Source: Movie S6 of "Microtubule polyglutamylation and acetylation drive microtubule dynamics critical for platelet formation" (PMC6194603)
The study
Megakaryocytes make platelets by extending long, thin, microtubule-filled branches (proplatelets). The authors use a Chinese hamster ovary (CHO) line, D723H, that expresses a partially activated mutant αIIbβ3 integrin and grows proplatelet-like extensions with swellings at their ends on fibrinogen. They ask how well it models megakaryocytes and what microtubule modifications do.

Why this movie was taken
It is part of the basic description of the cell model and is a photobleaching (FRAP) experiment. A D723H cell was labelled overnight with SiR-tubulin (grey, fluorescent microtubules) and spread on fibrinogen for 16 h. The caption refers to a swelling; the matching figure legend says microtubules in the extension shaft were bleached for 5 s. The bleached area is not marked, and whether the first frame precedes bleaching is not stated. Single panel, high-speed widefield, 5 planes per time point, every 5 s for 2 min; printed clock 00:00:00 to 00:02:00. Scale bar 5 µm.

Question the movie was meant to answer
What happens to microtubule fluorescence after bleaching, where and on what time scale?

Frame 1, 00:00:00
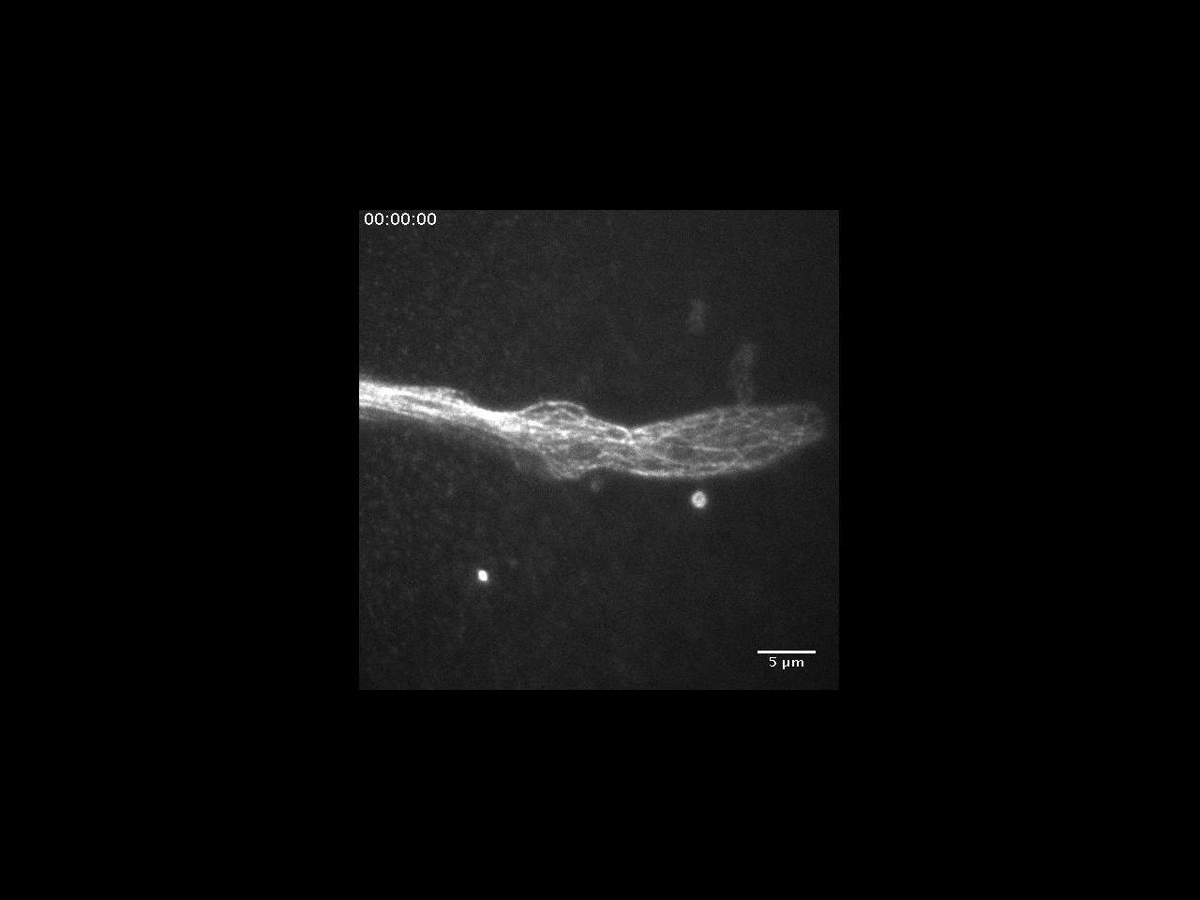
The D723H cell has sent out an extension whose shaft is packed with near-parallel microtubules that splay apart where the process widens. In the shaft the SiR-tubulin signal is dense and the filaments barely separable; beyond it they spread into a looser mesh, some bowing along the membrane around a small bulge, others crossing at a waist and fanning into an elongated terminal swelling about 15 µm long. The thinner signal there fits fewer microtubules per area, and several curve along the swelling's margins without forming an obvious closed coil.

In megakaryocyte proplatelets, such bundles are known to slide past one another, driven by dynein, while individual microtubules keep growing and shrinking; at the tips they bend into loops resembling the platelet marginal band. Bleaching a patch asks whether fluorescence returns, and whether by transport of labelled polymer or local turnover. SiR-tubulin is a docetaxel-based probe that lights up on polymer, so dye rebinding could also restore signal, and the drug may itself damp microtubule dynamics.

At present the array looks intact and continuous, with no sharply bounded dark gap. This is probably the state before bleaching, although a bleached zone within the dimmer regions cannot be excluded from one frame.

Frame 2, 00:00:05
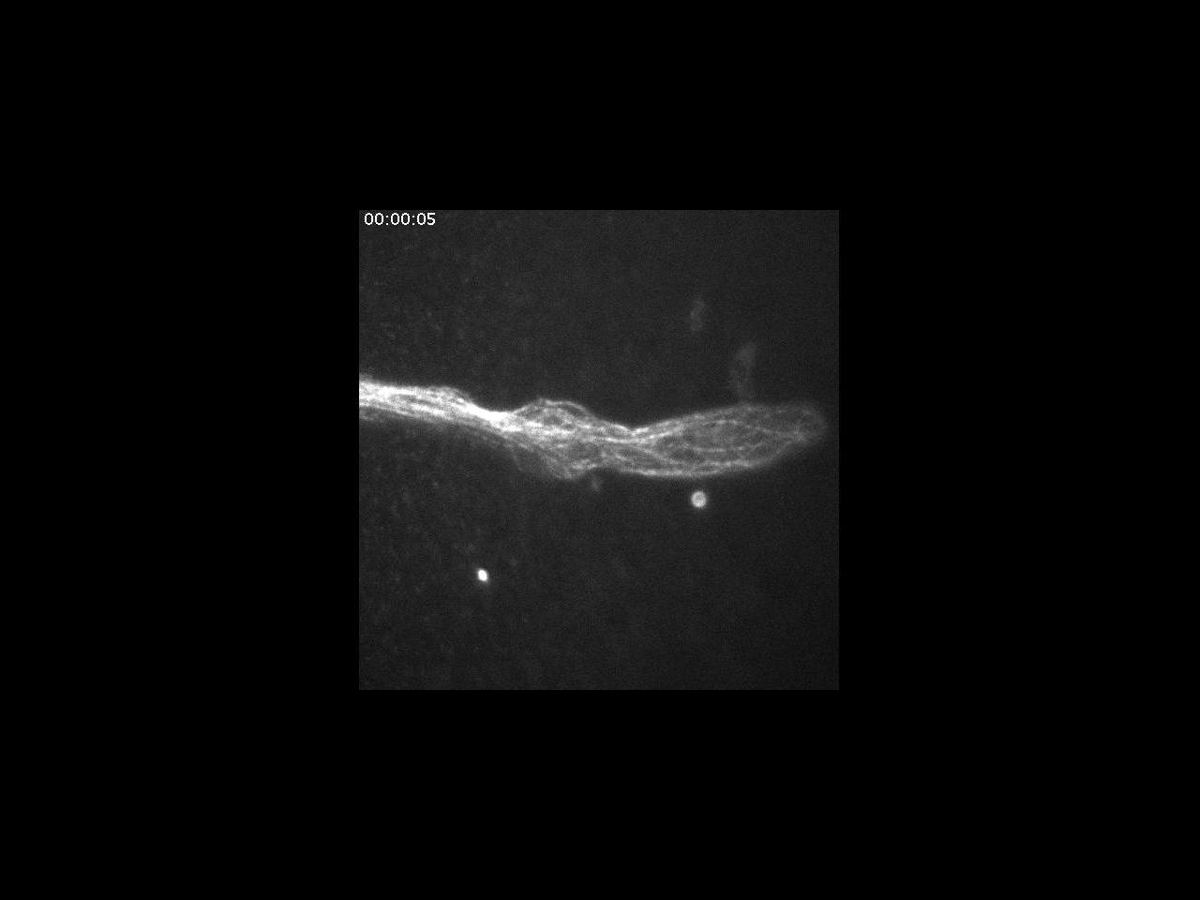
The microtubules in the extension shift and bend within seconds, while the array as a whole keeps its layout. At the waist, a filament that curved in a tight hook is no longer visible 5 s later, and smoother, straighter filaments now run through into the swelling. The arches in the small bulge have also changed curvature, and the mesh inside the swelling has shifted to longer, gentler curves. A buckled microtubule that straightens or slides free would explain the waist, probably under motor or membrane forces. Depolymerization of the hook is possible too, since plus ends in other mammalian cells can shorten by a micrometre or more in this time. A small focus change could contribute, so I would not assign a mechanism yet.

The shaft still carries dense SiR-tubulin signal and no sharply bounded gap has appeared, so neither bleaching nor recovery can be identified here. Remodelling this fast means a bleach mark's edges could soon blur by filament movement alone.

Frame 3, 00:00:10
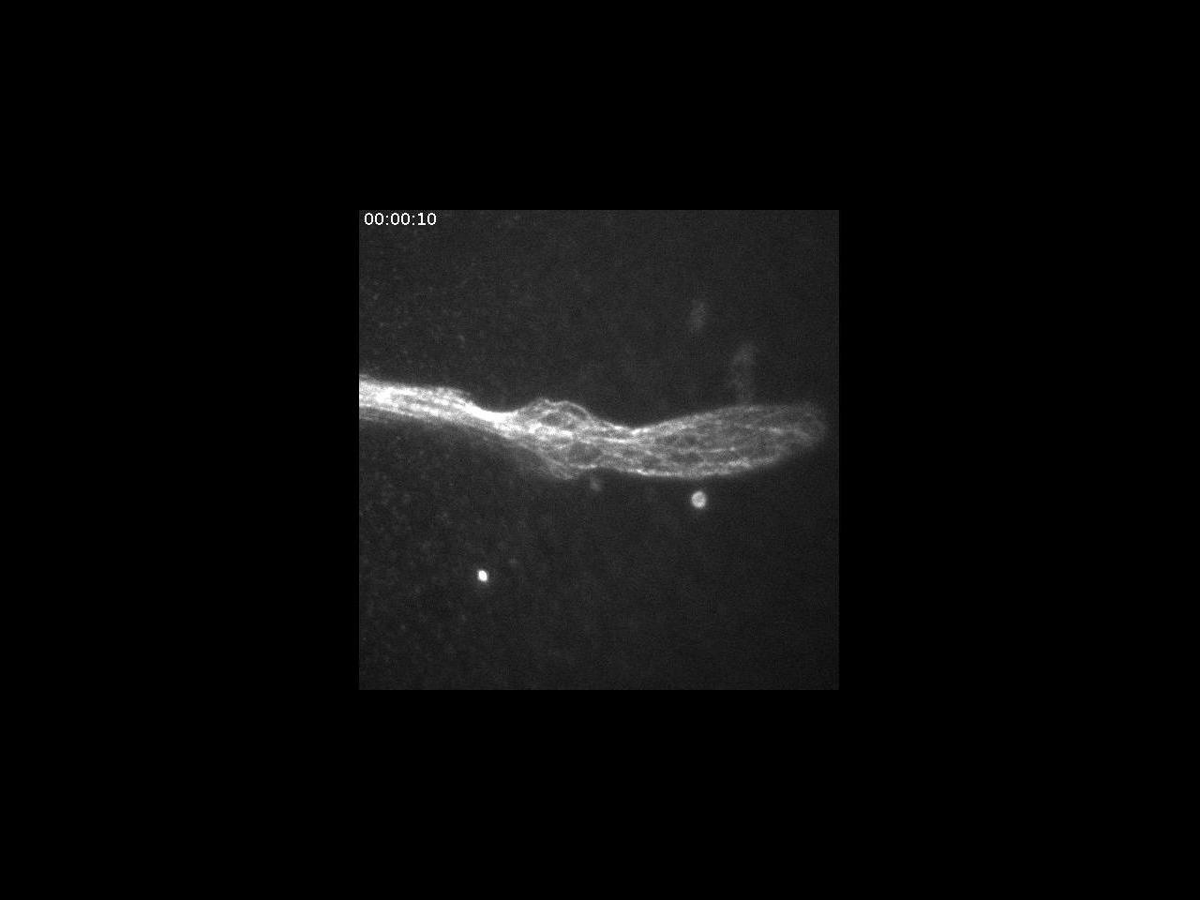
The microtubules keep rearranging inside an extension whose outline barely moves, so the filaments are shifting within the process rather than being carried along with it. In the bulge, the lower mesh still surrounds an oval, filament-poor pocket that has been there since the start, with microtubules skirting its edges, while the arch along the upper membrane persists with a changed curve. In the swelling, the long curves of 5 s ago have given way to a finer mesh with several small gaps. Lateral sliding and bending of existing polymer could do this in 5 s. A pocket that stays put while the filaments around it move might hold an unlabelled organelle that keeps them out, though a slight focus change may account for some of the difference in the swelling.

The shaft bundle stays dense through its narrow neck, with no bleached gap. The bulge pocket is too rounded and too closely framed by filaments to read confidently as a bleach mark, so recovery still cannot be timed.

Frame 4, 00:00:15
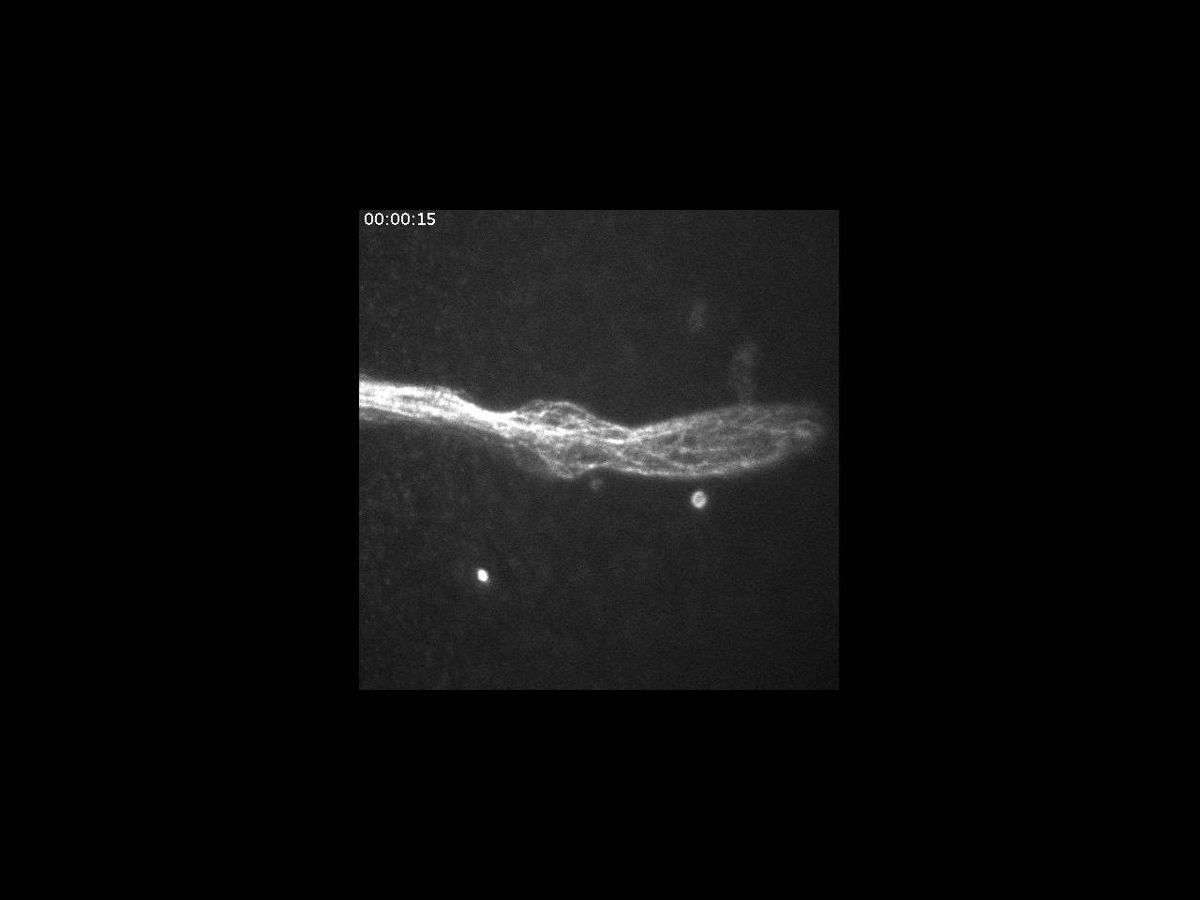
Microtubules at the far end of the swelling are now bent into tight curvature: a small ring of SiR-tubulin signal, roughly 1.5 to 2 µm across, sits just inside the tip where 5 s ago a strand ran lengthwise and curved at its end. A microtubule pushed against the end membrane could buckle and curl this way, and in proplatelets such bending is thought to precede marginal-band coils. One frame cannot show whether this ring is a closed coil, a bent end or filaments wrapping an unlabelled organelle, or whether it has just come into focus.

At the waist, the filaments have drawn together into a sharper crossing, with strands from each side passing diagonally into the swelling, which fits sliding and bundling of existing polymer. The filament-poor pocket in the lower bulge keeps its place and depth, although the strands framing it have shifted, so it outlasts the mesh around it. The shaft bundle remains dense, so there is still no identifiable bleach mark from which to time recovery.

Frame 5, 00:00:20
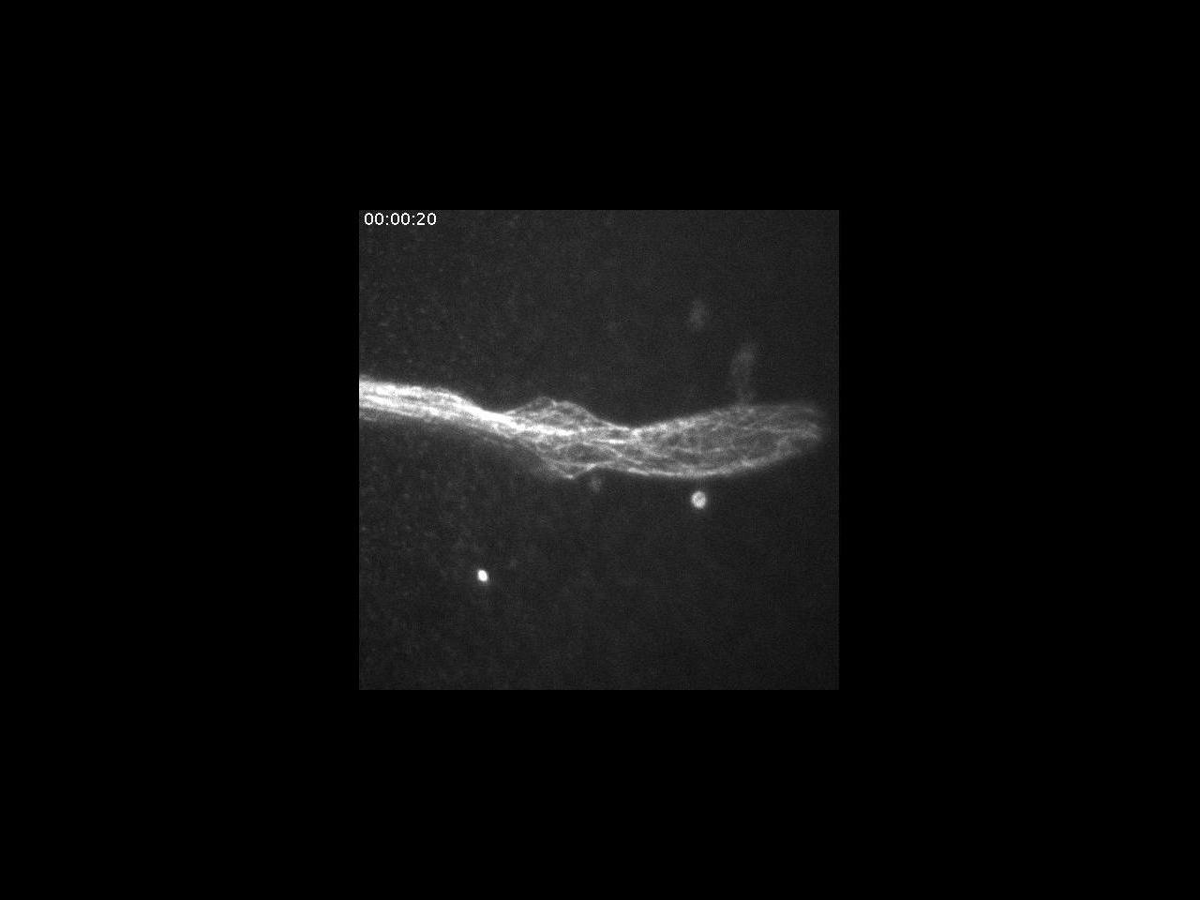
The microtubules along the margins of the bulge have become sharply bent. Its upper arch now has a notch between two shallow peaks, and its lower edge comes to a corner where two straight filament runs meet. Stiff microtubules meeting a compliant membrane could produce such corners, though membrane tension or actomyosin, both unlabelled, could also bend them.

The ring at the tip is no longer visible, and filaments there run lengthwise toward the end. It was therefore not a coil that held its form: a buckled end may have straightened, or the ring may have left focus. The oval pocket in the lower bulge remains framed by filaments after 20 s of rearrangement, which makes an unlabelled organelle there more plausible. By contrast with the moving arches, a short straight bundle at the waist stays almost in place, so the filaments do not all move together.

The shaft remains densely labelled, with no distinct bleached zone.

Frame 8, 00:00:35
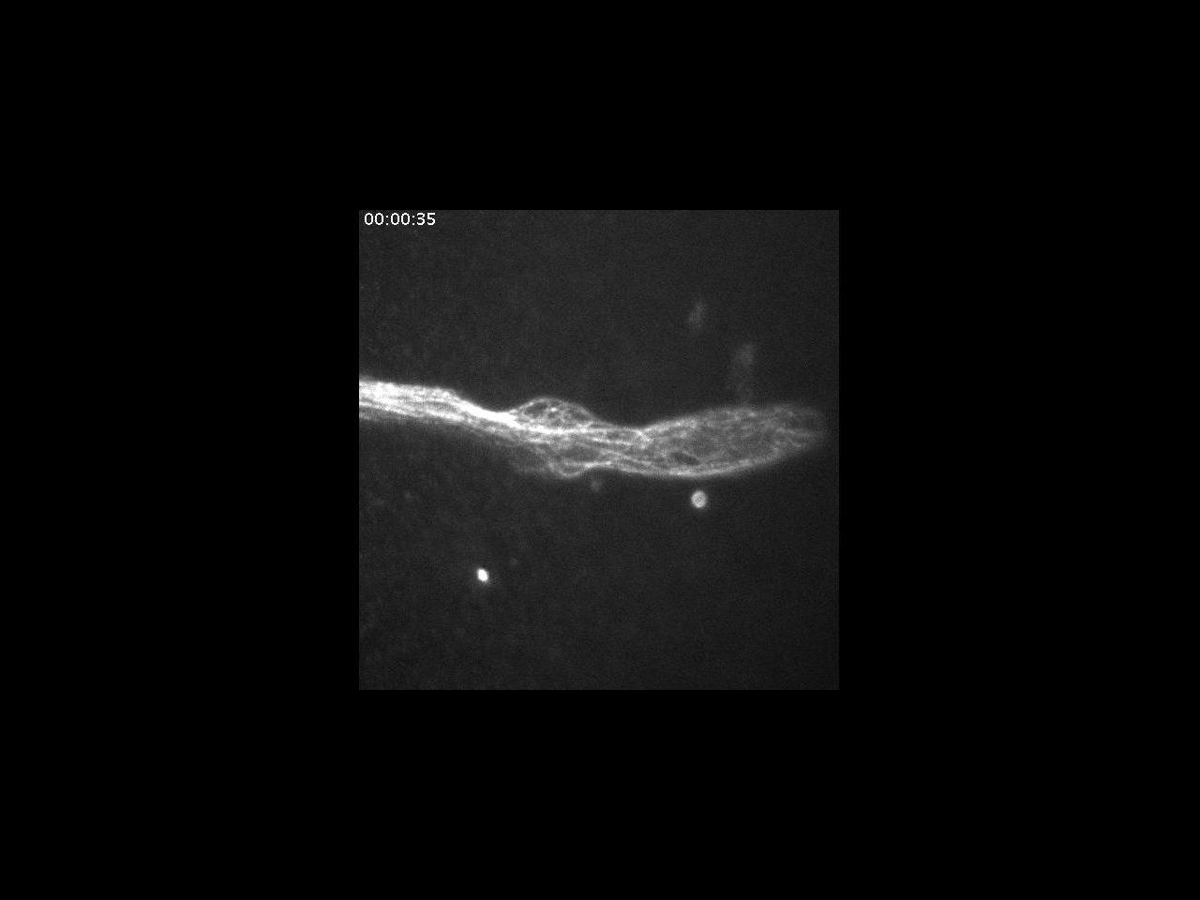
The microtubule mesh keeps deforming and relaxing at different rates along the extension. The notch in the bulge's upper arch was gone within 5 s, leaving a smooth dome, whereas the corner on the lower edge held for at least 10 s before rounding into a continuous curve by 35 s. That fits elastic filaments bent under load and then released, the lower ones probably held longer by crosslinks or membrane attachments. Growth or shortening of filament ends could also contribute.

Under the dome, filaments have separated into a net with clear gaps and a bright spot, probably where strands cross. At the waist, the short bundle has given way to longer, nearly parallel strands, so it was less fixed than I suggested. A new oval gap, roughly 2 µm long, has opened near the swelling's lower margin; filaments skirt it, which favours displacement, perhaps by an unlabelled organelle, over bleaching.

The shaft stays densely labelled with no bounded dark zone, so recovery still cannot be timed.

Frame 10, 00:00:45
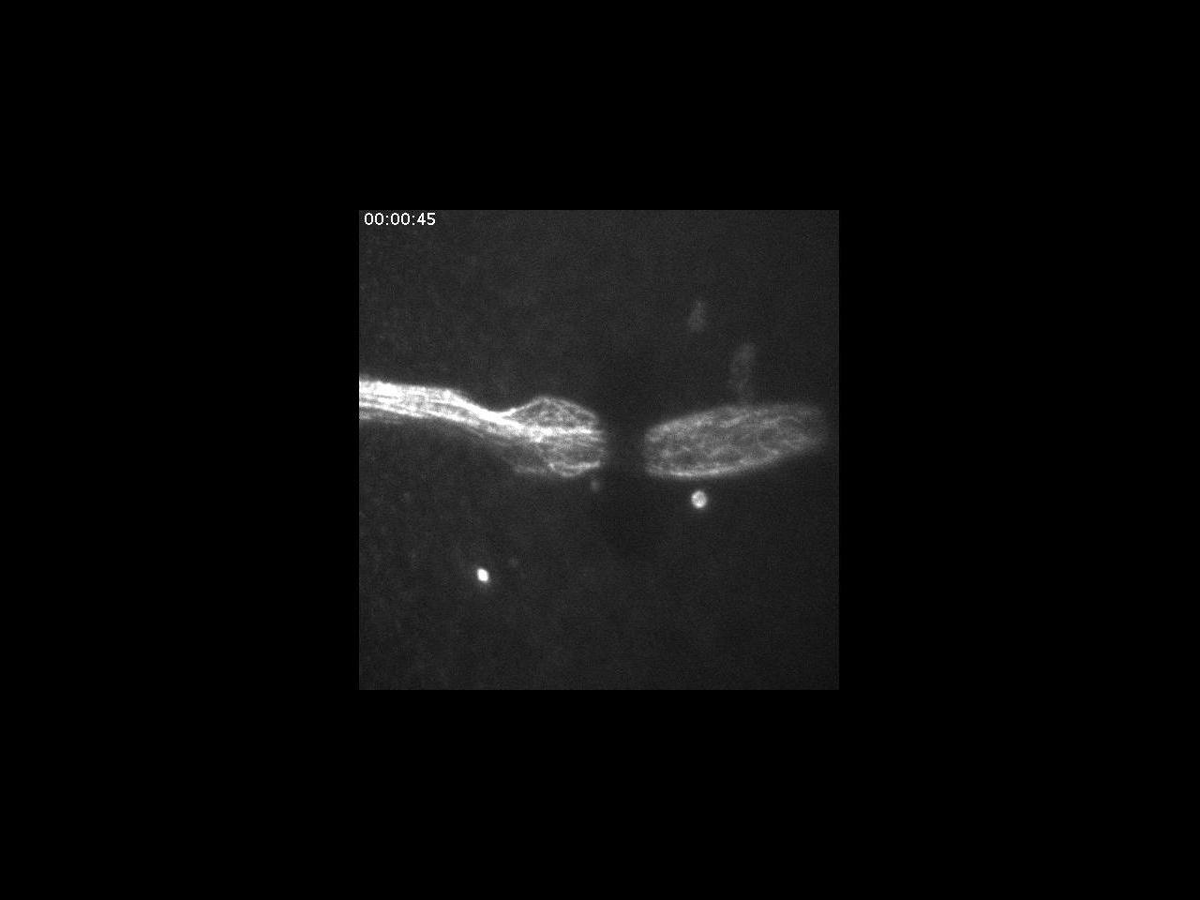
The bleach has now been delivered: between 40 and 45 s the SiR-tubulin signal disappeared across the full width of the waist, leaving a dark band between bulge and swelling. The band is about 4 to 5 µm long at half depth, its core retains only 10 to 20% of the earlier signal, and its softer edge reaches into the base of the swelling. It cuts through every filament whatever its direction, and both flanks stay in place. That fits local loss of dye fluorescence rather than the extension breaking or microtubules retracting, which should shift or round up the stumps. The faint haze beside the cell also dims, over a strip some 20 µm long crossing the extension, as expected if the light also bleached unbound probe around the cell. The microtubules probably still run through the gap unseen, although laser severing or local depolymerization cannot be excluded without a second label.

All the bending, sliding and pocket formation up to 40 s was therefore pre-bleach behaviour, so the bleach did not cause it. The target is the waist, not the dense shaft I had been watching.

Almost no signal has returned yet. The slightly frayed shaft-side edge may be just the soft edge of the bleach spot. Recovery can be timed from here.

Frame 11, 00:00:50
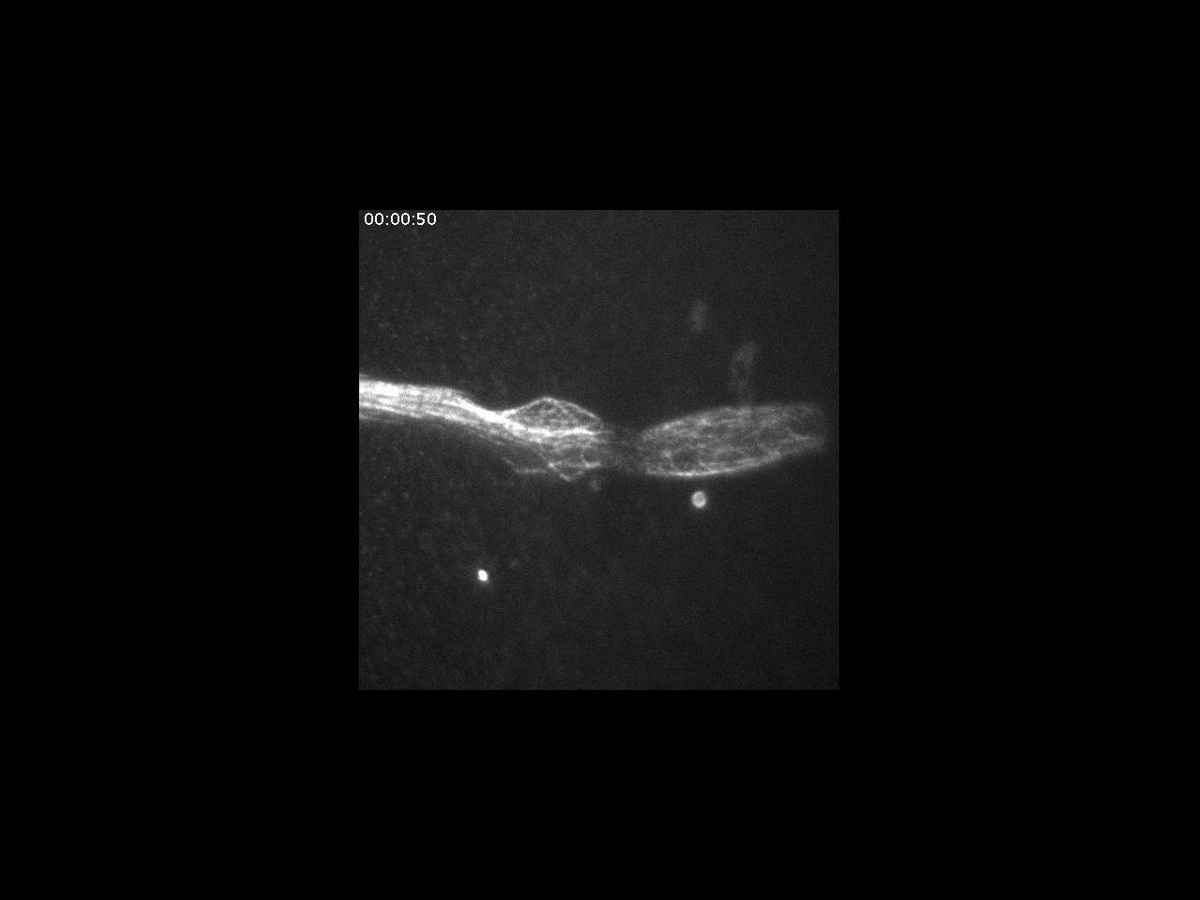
SiR-tubulin signal is already returning across the bleached waist, 5 s after the dark band was first seen: it has climbed from about 17% to nearly 40% of its pre-bleach level. A faint haze with hints of lengthwise strands now bridges shaft side and swelling, making a clean break in the extension unlikely.

The middle of the gap gains as much as its two ends, and the band has not narrowed. A front of labelled microtubules entering from the flanks should light the edges first. To reach the middle in one interval they would need at least 0.4 µm/s, possible for fast motor-driven sliding but at the upper end for plus-end growth. The even return fits better with unbleached dye binding to microtubules that never left, or partial recovery of the dye itself. Taxane probes of this kind bind tubulin reversibly [PMC12701065], and the dimmed haze beside the cell has already largely refilled, so mobile probe is probably at hand. Individual fast microtubules could still contribute. The brightest bundles on the shaft side stop near the bleach edge, so they have not slid in as intact units.

Filaments keep bending beside the target: the bulge's dome stays peaked and its lower margin has drawn into a sharp V, so remodelling continues after the bleach.

